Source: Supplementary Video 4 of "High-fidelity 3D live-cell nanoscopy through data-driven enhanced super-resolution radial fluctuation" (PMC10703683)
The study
The authors develop eSRRF, a new version of SRRF. Both are computational methods that use frame-to-frame fluctuations in fluorescence to reconstruct super-resolution images from stacks of ordinary microscope images. They test eSRRF on several microscopes and samples.

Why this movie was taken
It is the long-term live-cell test on a spinning disk confocal (SDC). U2OS human osteosarcoma cells, plated on fibronectin-coated glass, transiently express β-actin tagged with the photoswitchable fluorescent protein SkylanS. A 50-frame substack (405 nm activation, 488 nm excitation) was taken every 10 min for 12 h; each gives one reconstructed image. Colour is signal intensity, from black through red to yellow-white. After a title card, the layout seen at the end is one field split by a dashed line, eSRRF above and SRRF below; at right, the boxed area is enlarged in both versions. Whether other layouts, such as raw SDC, appear earlier is unsure. Clock in hh:mm. Scale bars 10 µm (main), 2 µm (enlargements).

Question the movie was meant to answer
What does the labelled actin do over 12 h, and how do the differently processed images of it compare?

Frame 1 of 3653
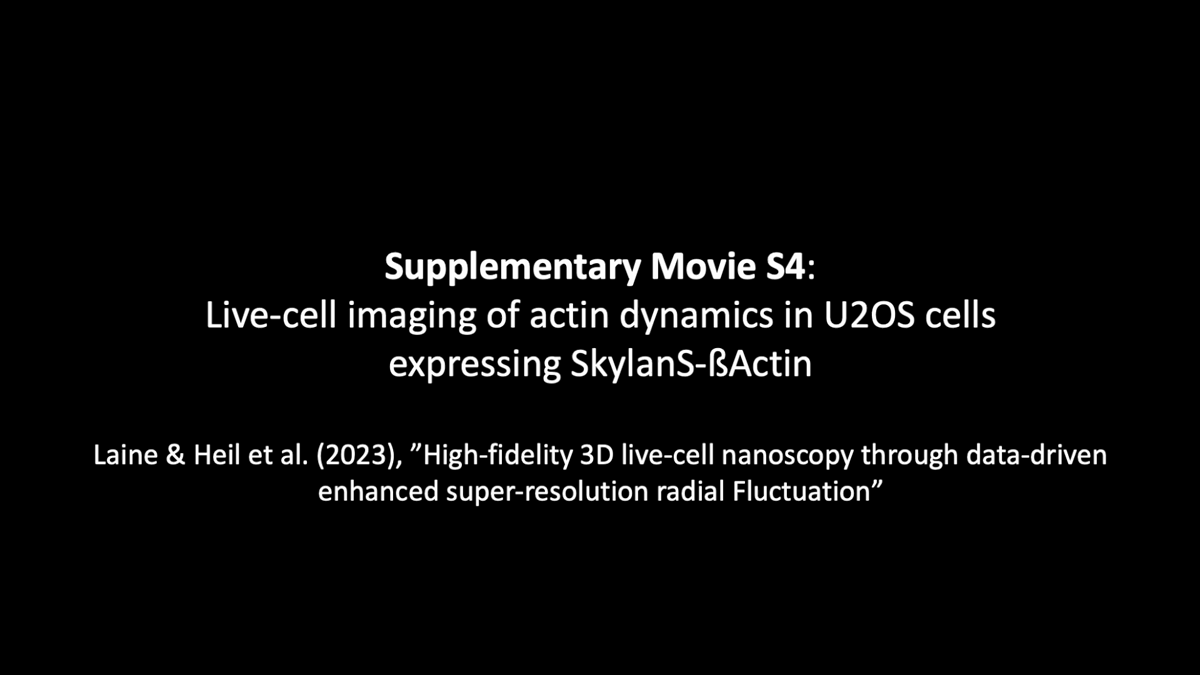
U2OS cells are flat, adherent, osteosarcoma-derived cells, and on fibronectin their integrins bind the matrix and build focal adhesions that anchor the actin cytoskeleton. In such cells, Arp2/3-branched actin networks generally push out lamellipodia, while formins and myosin II help assemble and tension contractile stress fibres and arcs. Filament subunits typically turn over within seconds to minutes, yet a stress fibre can persist for much longer because its parts are continually replaced. SkylanS-β-actin should join this pool, reporting both filaments and unpolymerised monomer. Because expression is transient, label level will probably differ between cells and drift over hours, so brightness alone will not measure filament amount.

The experiment asks how this network remodels over 12 h, and how faithfully eSRRF and SRRF render it from SkylanS fluctuations. Sampling every 10 min can follow cell spreading, migration and bundle rearrangement, but not the turnover of single filaments. Repeated 405/488 nm exposure might also stress the cells or bleach the label, so any late retraction or dimming will need care.

The cells' starting state is still unknown: this frame is only the title card, confirming the cell line and the probe, with no cell yet shown.

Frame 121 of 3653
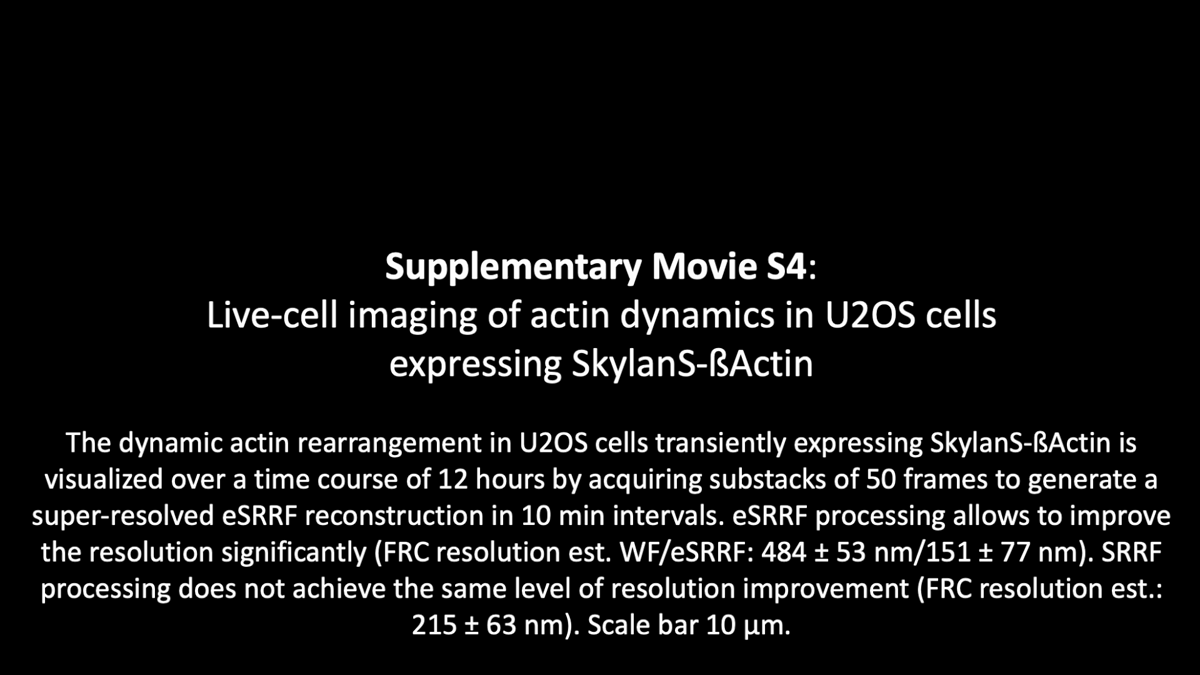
No actin or cell is visible yet, so the biology has not moved on; the title card now adds resolution estimates that set which parts of the network the movie can separate. A single actin filament is about 7 nm wide, so even the 151 ± 77 nm given for eSRRF cannot resolve one. Stress fibres, which in other work contain roughly 10–30 cross-linked filaments, should appear as single strands, and neighbouring bundles a few hundred nanometres apart could be told apart where the unprocessed image, at 484 ± 53 nm, would merge them. SRRF, at 215 ± 63 nm, should separate fewer, though the two spreads overlap. Dense branched lamellipodial actin will probably stay a sheet or mesh whose finest texture is unsafe to read as filaments. Fourier ring correlation (FRC) scores reproducible detail, not whether that detail is true, so a strand that persists between time points will be stronger evidence of a real bundle.

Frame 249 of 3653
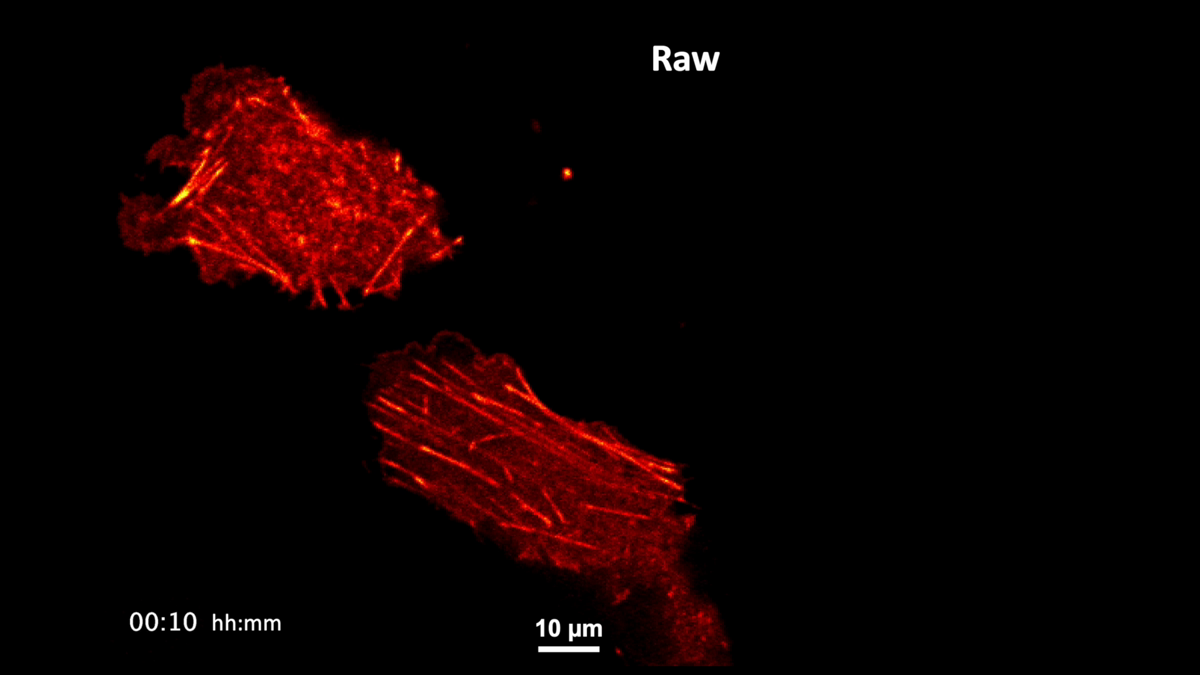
Ten minutes in, two well-spread U2OS cells hold their actin in quite different arrangements. The lower, elongated cell carries long stress fibres nearly parallel to its long axis, which suggests tension directed along it, presumably by myosin II pulling between adhesions near the two ends. The thin, lobed rim at its upper end, lacking thick bundles, is probably lamellipodial actin. The upper cell keeps its straight bundles mostly around the periphery, and short spikes along its lower margin may be anchored at adhesions or be retraction fibres. Its centre is mottled instead, perhaps short filaments, actin patches or cortex in the confocal section, with monomer adding haze.

Adhesions are not labelled, so anchorage is inferred from where bundles end. One time point cannot say which edges are advancing. This raw view already separates well-spaced bundles, giving an independent check on the strands in later reconstructions.

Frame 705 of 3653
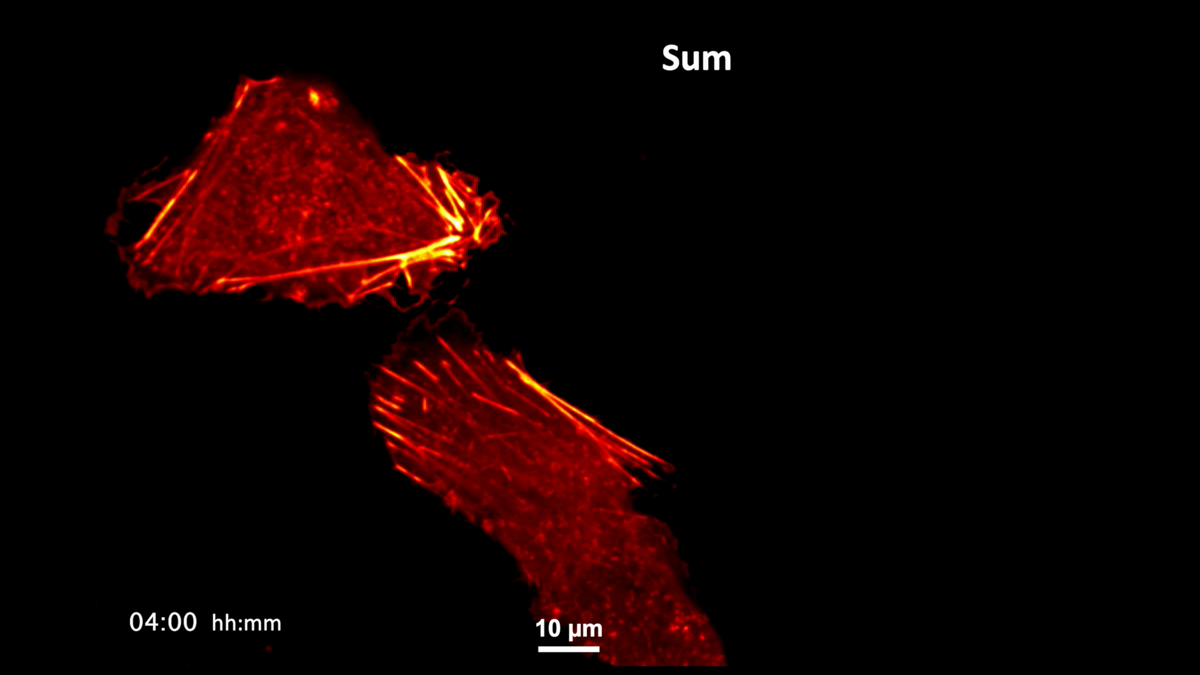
The upper U2OS cell has rebuilt its contractile actin, turning scattered peripheral bundles into a polarised, triangular frame. The change is staggered: the bundle inside its lower corner and those near its upper margin fade by about 01:40, one flank weakens but carries a bright bundle again at 02:00, and the original bundle along that end of the lower margin lasts past 02:00. A long stress fibre then grows along the lower margin and strengthens through 04:00, meeting shorter bundles at one corner. That corner is probably a strongly loaded adhesion site, where myosin II tension could align and gather filaments while reinforcing adhesions, although neither is labelled. Thin, changing lobes beyond the bundles suggest protrusion continues there.

The lower cell goes the other way: most long bundles crossing its middle fade by 02:00, leaving short ones at its upper end and a flank cable that then brightens. Local release of tension or disassembly could explain the loss, as could bundles leaving the confocal section. The edge beneath the flank cable also withdraws, leaving fibre tips projecting by 04:00.

Summing replaces raw display after 02:00, suppressing noise, so brightness and mottling cannot be compared across the switch; the new geometry was already visible in raw.

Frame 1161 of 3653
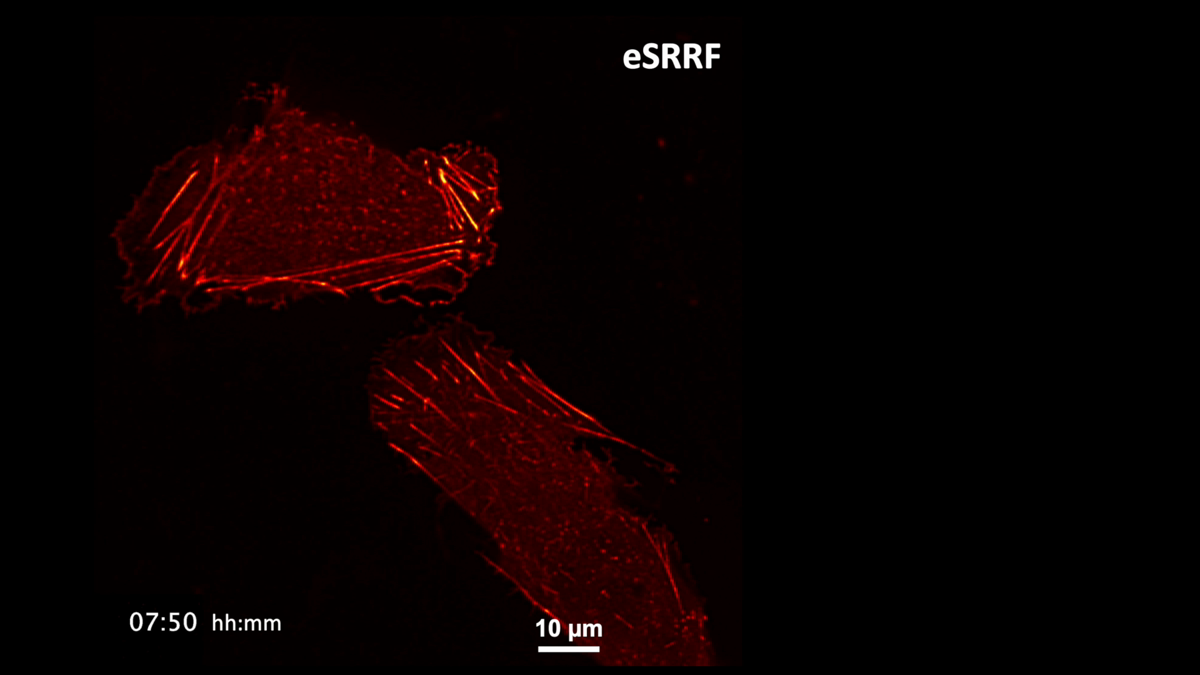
The upper U2OS cell is spreading its contractile load over more cables, then giving up its apex. Beside the single long fibre of 04:30, parallel bundles build up along the lower margin from about 05:50, and more gather along the flank rising from the opposite lower corner, suggesting a second anchorage there. The apex becomes ragged from about 06:00 and recedes between 07:00 and 07:50, leaving actin remnants. Adhesion release under myosin tension could explain this, although the edge may partly have left the confocal section.

Beyond the bundles, the thin lamella at the first corner repeatedly opens a gap and refills within 10–30 min, while the bundles beside it stay put. The lobe below that corner also hollows and fills, at different times, so each lobe probably protrudes and thins on its own. A whole-field focus shift would hardly do this.

The lower cell's short bundles hold nearly fixed positions, as expected of anchored ventral fibres. Its upper margin cable thins and bundles appear along both lower flanks, while the edge beneath the cable withdraws around a tip that stays fixed.

eSRRF's separate strands show that the corner bundles mostly converge rather than merge. Their persistence between time points supports real bundles; central puncta remain ambiguous.

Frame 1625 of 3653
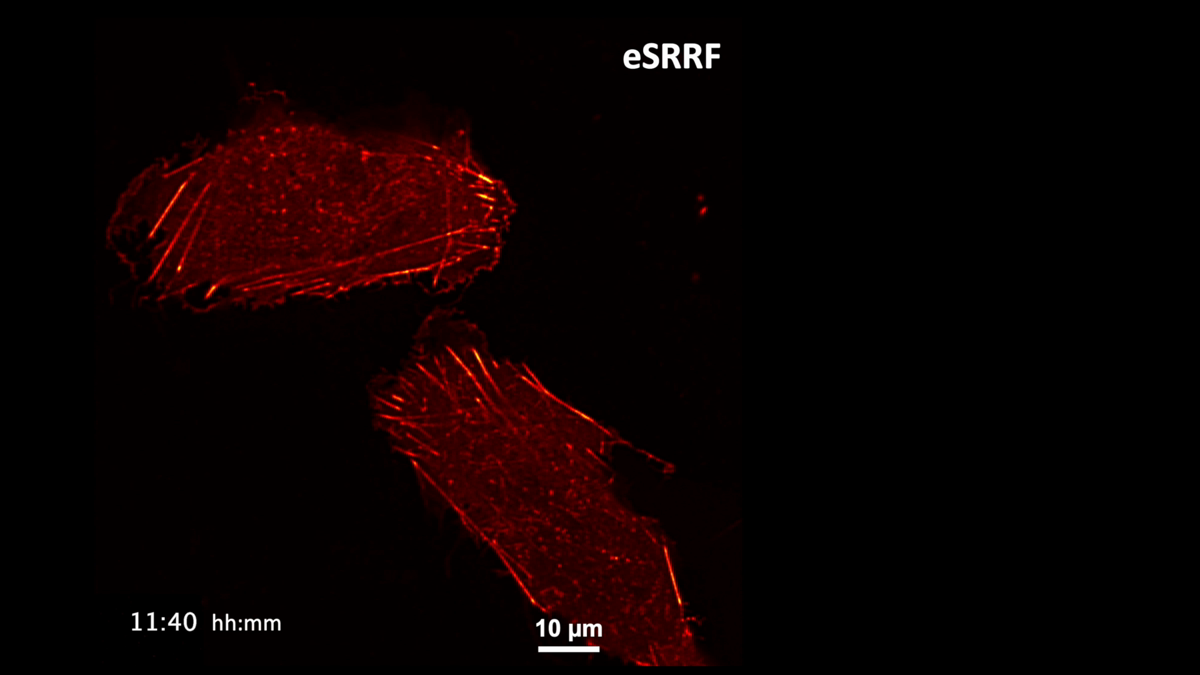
The upper U2OS cell is turning from a triangle with bundled corners into a rounder, elongated cell pulled mainly along its length. The long fibre reaching toward the lost apex fades by 09:00, probably because it no longer has an anchored end, while the actin remnants at that apex stay in place, as expected of attached traces. The steep bundles at the first corner weaken gradually, to about half strength near 10:10, and are lost by 11:20; by 11:40 short bundles point outward along a rounded, slightly advanced edge, and the notch above has filled. New adhesions forming as the edge spreads could reorient tension this way. Along the lower margin, long cables give way to staggered, overlapping bundles, suggesting load shared among more anchorages.

The lower cell keeps its anchored upper bundles, but a hole opens between them from 09:30 and closes by 10:20. It has a thin upper lobe at 11:00, probably branched-actin protrusion, and cables strengthen along both lower flanks. Its thin side extension keeps a fixed tip, consistent with a retraction fibre.

Continued protrusion, repair and bundle assembly argue against severe light damage, though milder stress remains possible.

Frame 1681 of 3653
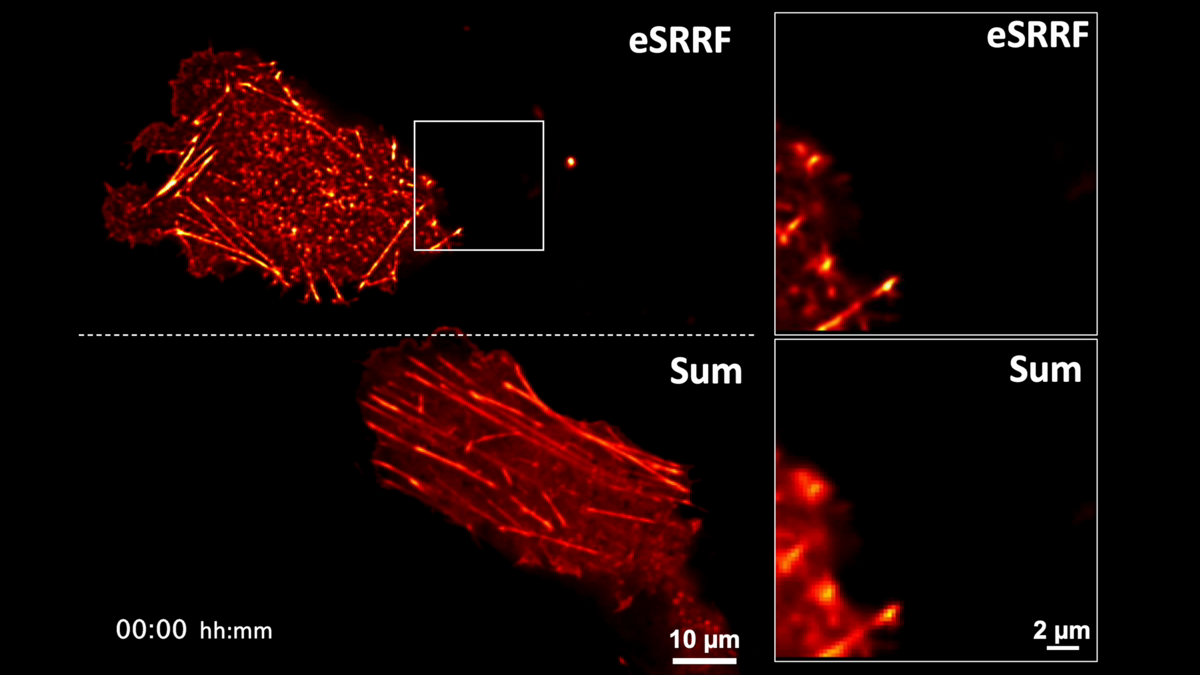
The 12 h sequence ends and replays from 00:00, so the abrupt change in cell shape is not a biological event. Up to 12:00, both U2OS cells largely keep their anchored bundles. The upper cell thins or withdraws between bundles at its lower corner, and the lower cell's edge recedes slightly at the base of its side extension, whose tip stays fixed. Local protrusion and retraction probably continue around stable adhesions.

The return to the start shows how much was remodelled: the lower cell again has long parallel stress fibres across its middle, most of which it had lost by 12:00.

At the upper cell's boxed margin, a bundle ending in a bright tip appears in both eSRRF and the sum, so it is not a reconstruction artefact. The larger actin spots beside it also match, though they change between neighbouring images while the bundle persists. They could be short-lived actin patches or cortex shifting in focus; finer eSRRF mottling remains uncertain.

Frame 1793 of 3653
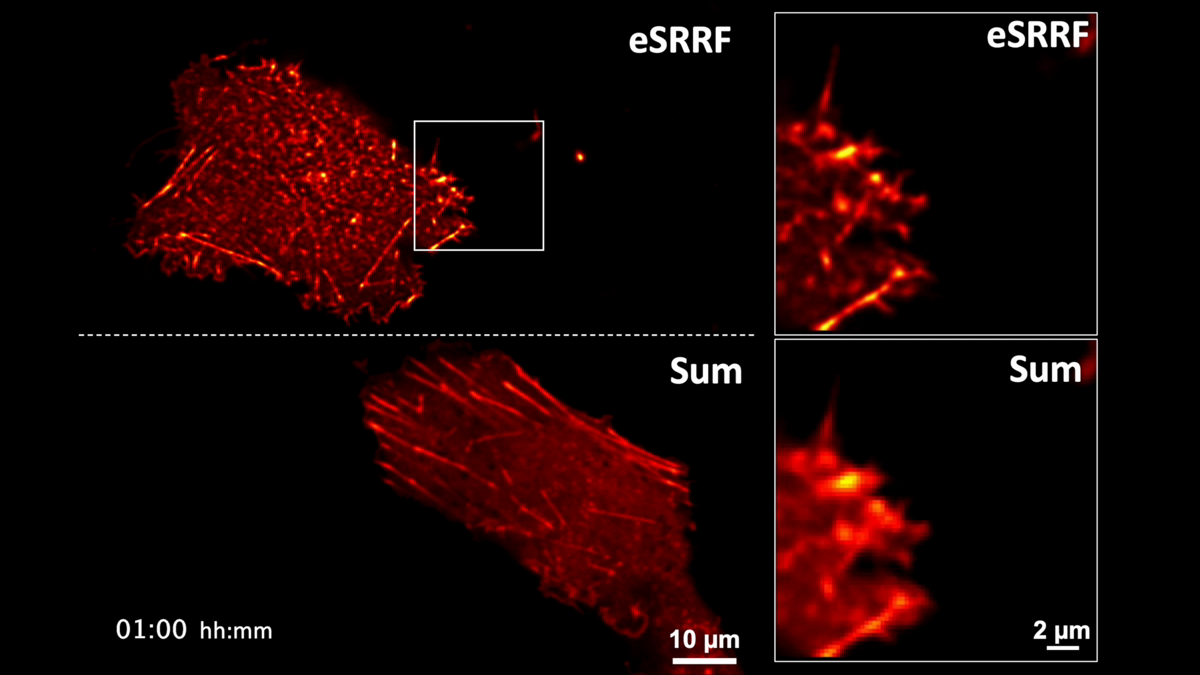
The upper U2OS cell is pushing its boxed margin outward while a contractile bundle beside it stays put. A lobe swells by 00:20 and breaks into spiky projections by 00:30, then the gap between them and the bundle largely fills by 00:40. By 01:00 the edge is several micrometres ahead of its start and studded with spikes. This stepwise advance suggests repeated branched-actin protrusion and ruffling, with the bundle probably held by an adhesion. The spike that appears between 00:50 and 01:00 reaches beyond any earlier edge there, favouring a filopodium over a retraction fibre. The sum shows it too, so it is real.

Elsewhere this cell withdraws its thin lobes at the opposite corner, loses bundles along its upper flank and advances its lower corner, so remodelling is local rather than a general collapse.

The lower cell keeps many stress fibres, but they dim with the whole cell, so bleaching may exaggerate their loss. Its lower margin sends out a looped protrusion by 00:40, which broadens by 01:00.

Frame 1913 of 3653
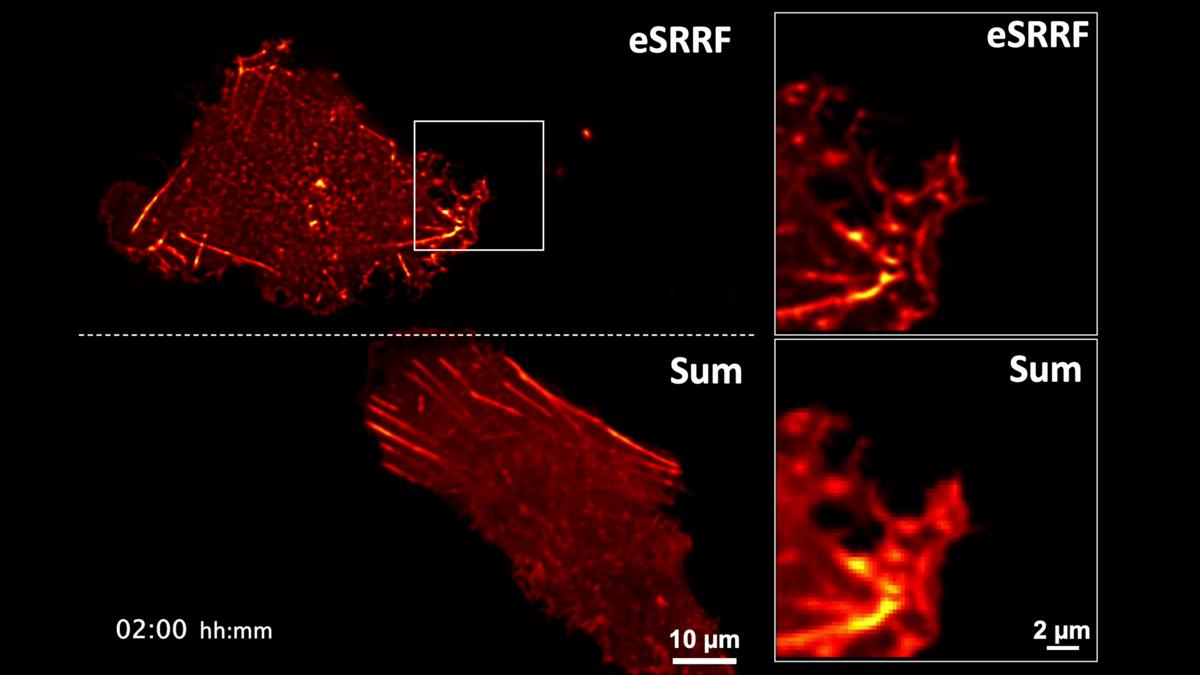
The upper U2OS cell is turning the margin it has just spread into a load-bearing corner. The spike of 01:00 is gone by 01:10, as expected of a filopodium, and a star-shaped protrusion at 01:30 disappears within 10 min, so many extensions fail to stabilise. The bright bundle tip hardly moves, supporting a fixed adhesion there. From 01:30 additional strands gather at it, and by 02:00 its bundle lies flatter and reaches further inward, probably because myosin II tension is aligning filaments toward this anchor. The lamella above thins and opens gaps, visible in the sum too, while a narrow protrusion extends beyond.

This cell's opposite flank draws inward as its apex narrows and gains upward-pointing bundles, and a rounded lobe spreads at the left corner, completing the triangular shape.

The lower cell loses fibres across its middle but keeps bright ones at its upper end and flank. That selectivity makes bleaching alone an unlikely cause. A notch opens below the flank fibres, whose ends stay put, suggesting edge withdrawal between anchors.

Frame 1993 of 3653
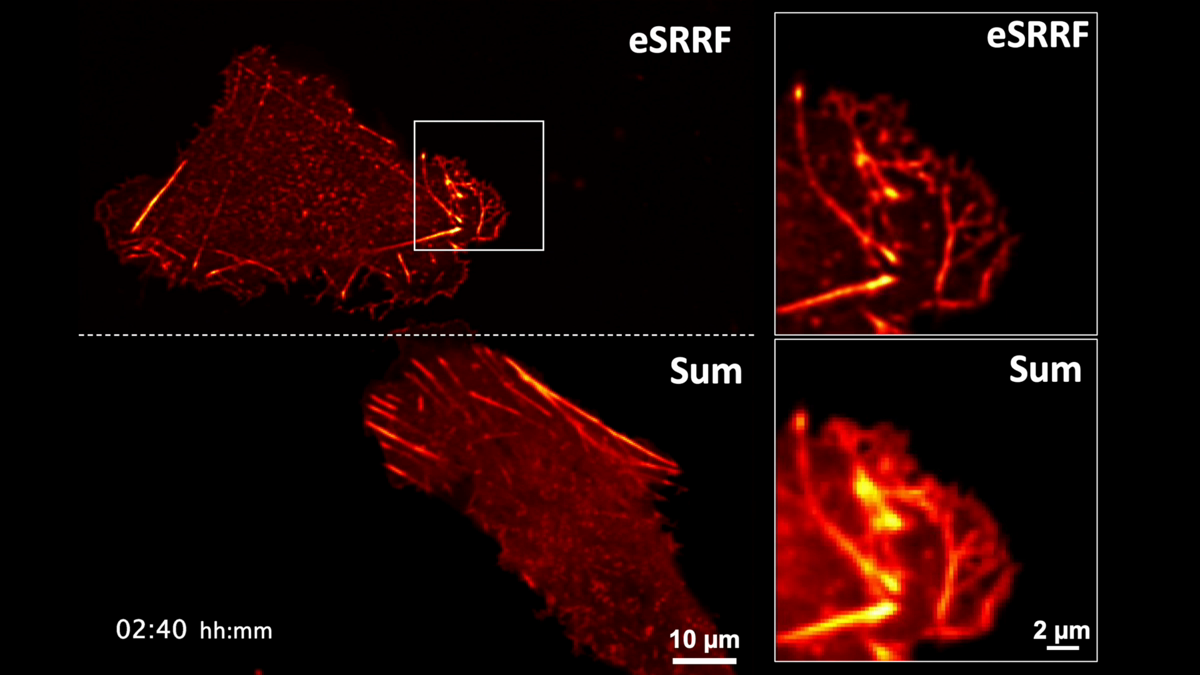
The upper U2OS cell loses part of its boxed margin, then rebuilds it around the same anchor. By 02:10 the narrow protrusion is gone except for two detached actin traces ahead of the edge, perhaps left behind on the matrix or still connected outside the confocal section. The edge refills by 02:20, and by 02:40 a rounded, spiky lobe has spread beyond the bundle tip. Its branching strands are probably small bundles or ruffle folds within Arp2/3-built actin.

Throughout, the original bundle holds its tip and becomes straighter. A second bundle extends inward from this corner by 02:20. By 02:40 a strand there bows inward to a bright spot that has stayed at the upper margin since 02:10, as expected of a contractile arc between two adhesions. The sum shows it too.

Lamella also spreads below this corner, while the left end of the lower margin swaps its long cable for shorter bundles. The lower cell keeps its upper fibres and a strong flank cable, but its edge recedes further beneath that cable.

